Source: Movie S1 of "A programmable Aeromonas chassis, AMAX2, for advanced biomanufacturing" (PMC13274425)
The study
The authors delete virulence-associated genes from an Aeromonas-derived laboratory strain to make AMAX2, a rod-shaped bacterium meant as a host for protein production, and test what added functions it can carry. One is the type VI secretion system (T6SS), a contact-dependent protein delivery machine, here taken from Aeromonas dhakensis SSU and placed on a plasmid.

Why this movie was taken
It is part of testing the plasmid-borne T6SS in AMAX2. The cells carry pT6S-NP, in which the T6SS genes are under their native constitutive promoter, so no inducer is needed; a companion movie uses an inducible version. Green is VipA-sfGFP, a component of the T6SS sheath fused to a fluorescent protein. Live cells lie on a 1% agarose pad made with LB at 37°C, imaged on an inverted microscope with a 100x oil objective, every 10 s for 5 min. Single panel, no printed clock or scale bar; the matching figure panel is a 20 × 20 µm field, and this movie is probably about that size.

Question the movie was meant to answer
Where is VipA-sfGFP in these cells, and does its distribution change over time?

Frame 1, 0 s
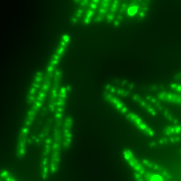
These AMAX2 cells carry a plasmid-borne type VI secretion system, a contractile machine that, as known from other bacteria, fires a protein spike into neighbours. A membrane-anchored baseplate seeds an inner Hcp tube, and VipA and VipB polymerise around it into a sheath that can span the cell. Contraction drives the tube and its spike outward, then the ATPase ClpV takes the spent sheath apart so its subunits can be reused. VipA-sfGFP therefore reports both free subunits and assembled sheath. The movie asks whether that pool is reorganised within minutes, as a working machine should do.

The cells are already making VipA without inducer, as expected from the native promoter. Most rods hold several compact foci or short bands along their length over a weaker diffuse cytoplasmic signal, so VipA is concentrated at many sites rather than only at the poles. Some bands lie across the cell's width, as sheaths might, but a still cannot separate extended sheaths, contracted sheaths and inert clusters. VipA level varies widely between neighbours, perhaps through plasmid copy number, though focus also contributes. Two very bright bodies are probably aggregates or abnormal cells. Turnover of the foci will be the test.

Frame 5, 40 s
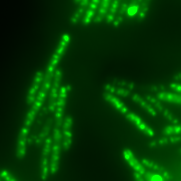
VipA is being redistributed locally within tens of seconds, while most of its foci stay put. In the short rod at the right edge of the elongated cluster, two neighbouring foci give way between 20 and 40 s to one continuous, slanted band across the cell. Near the lower pole of the long rod beside it, a separate subpolar focus becomes distinct as the polar one dims.

The band could be a sheath polymerising across the cell; in *Vibrio cholerae*, extension takes roughly 20–30 s, so the pace fits. Two foci drifting together or into focus would look similar. Contraction takes milliseconds there, so 10 s sampling could show only its outcome, and I see no clear shortening that would establish firing.

Many other foci, including the bright one at the long rod's upper pole, hold their positions. They may be slowly recycled sheaths, stable assembly sites or inert clusters. Part of the pool is therefore mobile, but secretion is not demonstrated.

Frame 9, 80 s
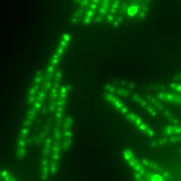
VipA is still being rearranged locally, against a largely persistent set of assemblies. In the short rod at the edge of the elongated cluster, the transverse band that appeared by 40 s remains through 80 s, becoming less slanted and only slightly narrower. That persistence makes a chance overlap of drifting foci less likely. It fits an extended sheath waiting to fire, since *V. cholerae* sheaths can stay extended for some time, but a stable cluster remains possible.

In the long rod beside it, the subpolar focus that was emerging at 40 s sharpens by 50 s and then holds, so VipA has gathered at a new, lasting site. In the longest rod the opposite happens: a mid-cell focus fades over 40-80 s, while the bright focus nearer the upper pole holds its place. Subunits may be leaving the dimming assembly at the tens-of-seconds pace expected of ClpV-driven recycling, although movement out of focus could look the same.

Without a visible contraction before the loss, this supports local VipA dynamics but not a completed firing cycle. Most other foci change little, so turnover appears uneven among sites.

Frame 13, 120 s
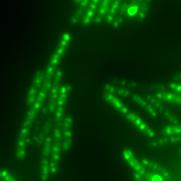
VipA continues to be rearranged within single cells, and one change is now the best candidate for contraction. In a faint rod at the upper edge of the fan-shaped group, a streak about 0.7 µm long is replaced between 90 and 100 s by a more compact spot of about 0.5 µm. The spot is brighter at its peak while its total signal is about unchanged, so VipA condensed rather than dispersed. An extended sheath shortening between samples would do this, though a tilting sheath could too. By 110 s the spot has moved a further 0.2 µm or so. In *V. cholerae*, sheaths often come off their envelope anchor seconds after contraction [PMC5797969], so the movement is compatible with firing, but delivery into a neighbour is not shown.

Elsewhere the trend is the reverse. In the rod beside the one with the transverse band, a broad patch resolves into a slanted band by about 100 s, and in a dim cell between the long rods, blurred spots become a thin oblique line by 120 s. Both could be sheath assembly or a structure turning into view.

The transverse band itself persists, now for at least 80 s, as do most bright foci, so long-lived assemblies coexist with the changing ones.

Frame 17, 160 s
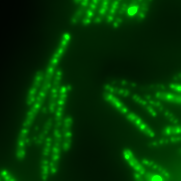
VipA is rearranged abruptly at one site while it gathers at others nearby, so assemblies clearly differ in lifetime. In the bright rod of the fan-shaped group, the compact polar focus loses about half its peak within one 10 s step, between 120 and 130 s, and leaves a weaker, broader patch, which by 150 s is a short band across the pole. The bright focus farther along the same rod holds steady, so the whole cell did not go out of focus. ClpV takes tens of seconds to dismantle a contracted sheath in *V. cholerae* [PMC4632598], so a step this sudden followed by a new shape looks less like simple disassembly and more like an assembly that turned, detached or was replaced. Contraction between samples cannot be excluded.

In the faint rod next to it, a new focus brightens from 130 s to 150-160 s beside an existing one, with signal beginning to fill in between. A polar focus in the upper cluster likewise becomes a band across the cell by 140-150 s. Both are candidates for sheath assembly. The thin line seen at 120 s in the dim cell between the long rods has broken back into faint spots, so it was short-lived, whether disassembled or turned out of view.

Most bright foci stay put. VipA redistribution is well supported, but firing is not.

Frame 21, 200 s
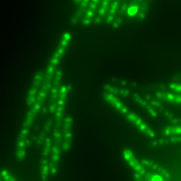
VipA-sfGFP keeps changing its arrangement within single cells, with gathering again easier to see than contraction. In the faint rod of the fan-shaped group where a new focus had appeared by 160 s, that focus and its neighbour begin to join by 180 s and form one continuous band, about 1 µm long, by 190-200 s. Subunits may be polymerising into a sheath between the two sites, although one sheath turning into the focal plane could look the same. At the end of the rod beside it, two close foci that have been there since the start blend into a single smooth streak ending at the pole by 190-200 s, again without visible shortening.

Nearer the edge of the group, spots in another faint rod link into a thin oblique line at 190 s but are separate again at 200 s, too brief to call assembly and disassembly. Among the long rods, a small spot in the dim cell fades, perhaps through subunit loss, bleaching or defocus. Most bright foci persist, which fits uneven turnover, with firing still unproven.

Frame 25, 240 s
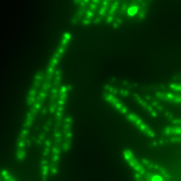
VipA is now being redistributed out of the two streaks that had formed most clearly in the fan-shaped group, so these shapes last only tens of seconds. In the faint rod whose spots had joined by 200 s, the band bends at 210 s and by 220 s has parted into two pieces, one of which becomes a compact focus by 240 s. In the streak at the end of the rod beside it, the middle dims while the signal on either side gathers into two separate foci, one at the pole.

Total signal stays nearly constant in the polar streak and falls only modestly in the other, so most of the VipA has regrouped nearby rather than returned to the free pool. Two structures that had lain end to end may have moved apart, or sheaths may have broken or condensed; tilting could add to it. ClpV-driven removal of subunits would be expected to dim the site, which is not the main change here. Neither is a demonstrated firing cycle.

Gathering continues too. In the dim rod between the long ones, a blurred spot sharpens by 230 s into a band across the cell, about 0.6 µm long, and in the upper cluster neighbouring spots merge into an oblique streak by 240 s. Either could be a new sheath. The brightest foci mostly hold position, so the long-lived population still dominates in these cells.

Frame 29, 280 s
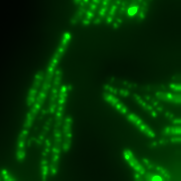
VipA assemblies are now shifting and breaking up more than vanishing. In the faint rod beside the lower bright body, one focus in the middle of the row moves about 0.3 µm along the cell while the polar focus stays put, so a VipA-poor gap opens between them. The foci beyond it hardly move, which suggests that an assembly relocated rather than that the whole cell slid. It may have come free of its attachment, or the cell may be pinching or bending there; the outline is not visible enough to tell. At the rod's outer end, the polar signal narrows over several samples into a compact, slanted focus, too gradual for millisecond contraction.

The oblique streak that appeared in the upper cluster by 240 s stays about 1 µm long until 260 s, then loses one end within a single sample, leaving a separate spot beyond it and a streak of about 0.8 µm. The remaining part does not brighten, so this looks more like a break, or two neighbouring structures parting again, than like a sheath condensing as it fires.

In the bright rod of the fan-shaped group, the steady focus still holds. Most bright foci persist, so turnover remains uneven and firing unproven.

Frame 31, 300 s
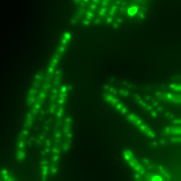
VipA is still being rearranged at the end of the movie. In the long rod beside the short one at the cluster's edge, two foci below its bright polar end stay separate through 290 s, then join into one short streak by 300 s. Sheath may be polymerising between them, or one structure may have turned into focus; a single frame cannot tell. In the dim cell between the long rods, a faint curved line loses continuity by 290 s and leaves a separate spot at one end, which fits subunit loss, though this signal is weak. Near the upper pole of the longest rod, a subpolar focus becomes distinct while the polar one holds.

Over five minutes, then, VipA sits in many foci and short bands along these cells, and a minority reorganise within tens of seconds while most persist. That supports dynamic sheath assembly and recycling without inducer. Contraction remains a candidate at best, and delivery into neighbours was not tested here.

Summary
AMAX2 cells make the type VI secretion system from its native promoter. VipA, with VipB, polymerises around an inner tube to form a sheath, whose contraction fires the tube; ClpV then recycles the subunits. At 0 s VipA already sits in many foci and short bands along the cells, over a weaker cytoplasmic pool. A minority of these rearrange within tens of seconds. Two foci became a transverse band by 40 s. One streak condensed into a compact spot by 100 s, keeping its total signal, the best candidate for contraction. A polar focus lost half its peak in one step at 120-130 s, then reshaped, while its neighbour held. Two foci joined into a band about 1 µm long by 200 s and parted by 220 s, with most of the VipA staying nearby. Of about 100 foci at the start, just over half could be followed to 300 s, and about three quarters of the brighter ones. Signal fell by about 16%, as bleaching would do, but the contrast of foci over cytoplasm did not change, so there was no net shift between assembled and free VipA. Assembly and local regrouping are likely; firing and delivery are not shown.

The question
The movie clearly answers where VipA-sfGFP is: in multiple foci and short bands along most rods, at poles and along the cell body, with a diffuse cytoplasmic background (0 s, and throughout). It partly answers whether the distribution changes. Local change is well supported, at 20-40 s, 120-130 s and 190-220 s, because neighbouring foci in the same cells stay put, while the overall pattern shifts only slowly. The cause is less certain: polymerisation, disassembly and structures moving or tilting through focus look alike in one plane. Sampling every 10 s would miss a millisecond contraction, so the 90-100 s change remains only a candidate. Dynamic sheaths are likely; completed firing is unproven.

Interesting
1. The transverse band in the short rod shrinks gradually, from about 0.8 µm at 50-60 s to about 0.5 µm by 210-230 s, toward the outer side of the cell. This is far too slow for contraction, and the band's peak grows no brighter. Loss of subunits from one end, or slow turning out of the focal plane, fits better. I am fairly sure of the change, unsure of its cause. Subsecond imaging, with a ClpV deletion and a non-contractile VipA mutant, would separate these.

2. In *V. cholerae*, about half of wild-type sheaths contract within 5 min [PMC5797969], yet here clear candidates are rare and many foci simply persist. Some may be inert: foci resembling protein aggregates form in *V. cholerae* when the baseplate is defective [PMC7545191]. The two very bright bodies, which keep their shape for five minutes, may be the extreme case. Confidence is low to moderate, since the species differ, sampling is coarse and saturation could hide change inside the bodies. Photobleaching recovery, a baseplate mutant and a membrane stain would test this.

3. The longest rod is about 14 µm if the field is 20 µm, and it lengthens steadily: two foci near its opposite ends move apart by almost 4% in 5 min, so the cell is probably growing. It could be a filament with delayed division or a chain of cells. Confidence is moderate for growth, low for its form; membrane staining, longer imaging and a plasmid-free control would tell.

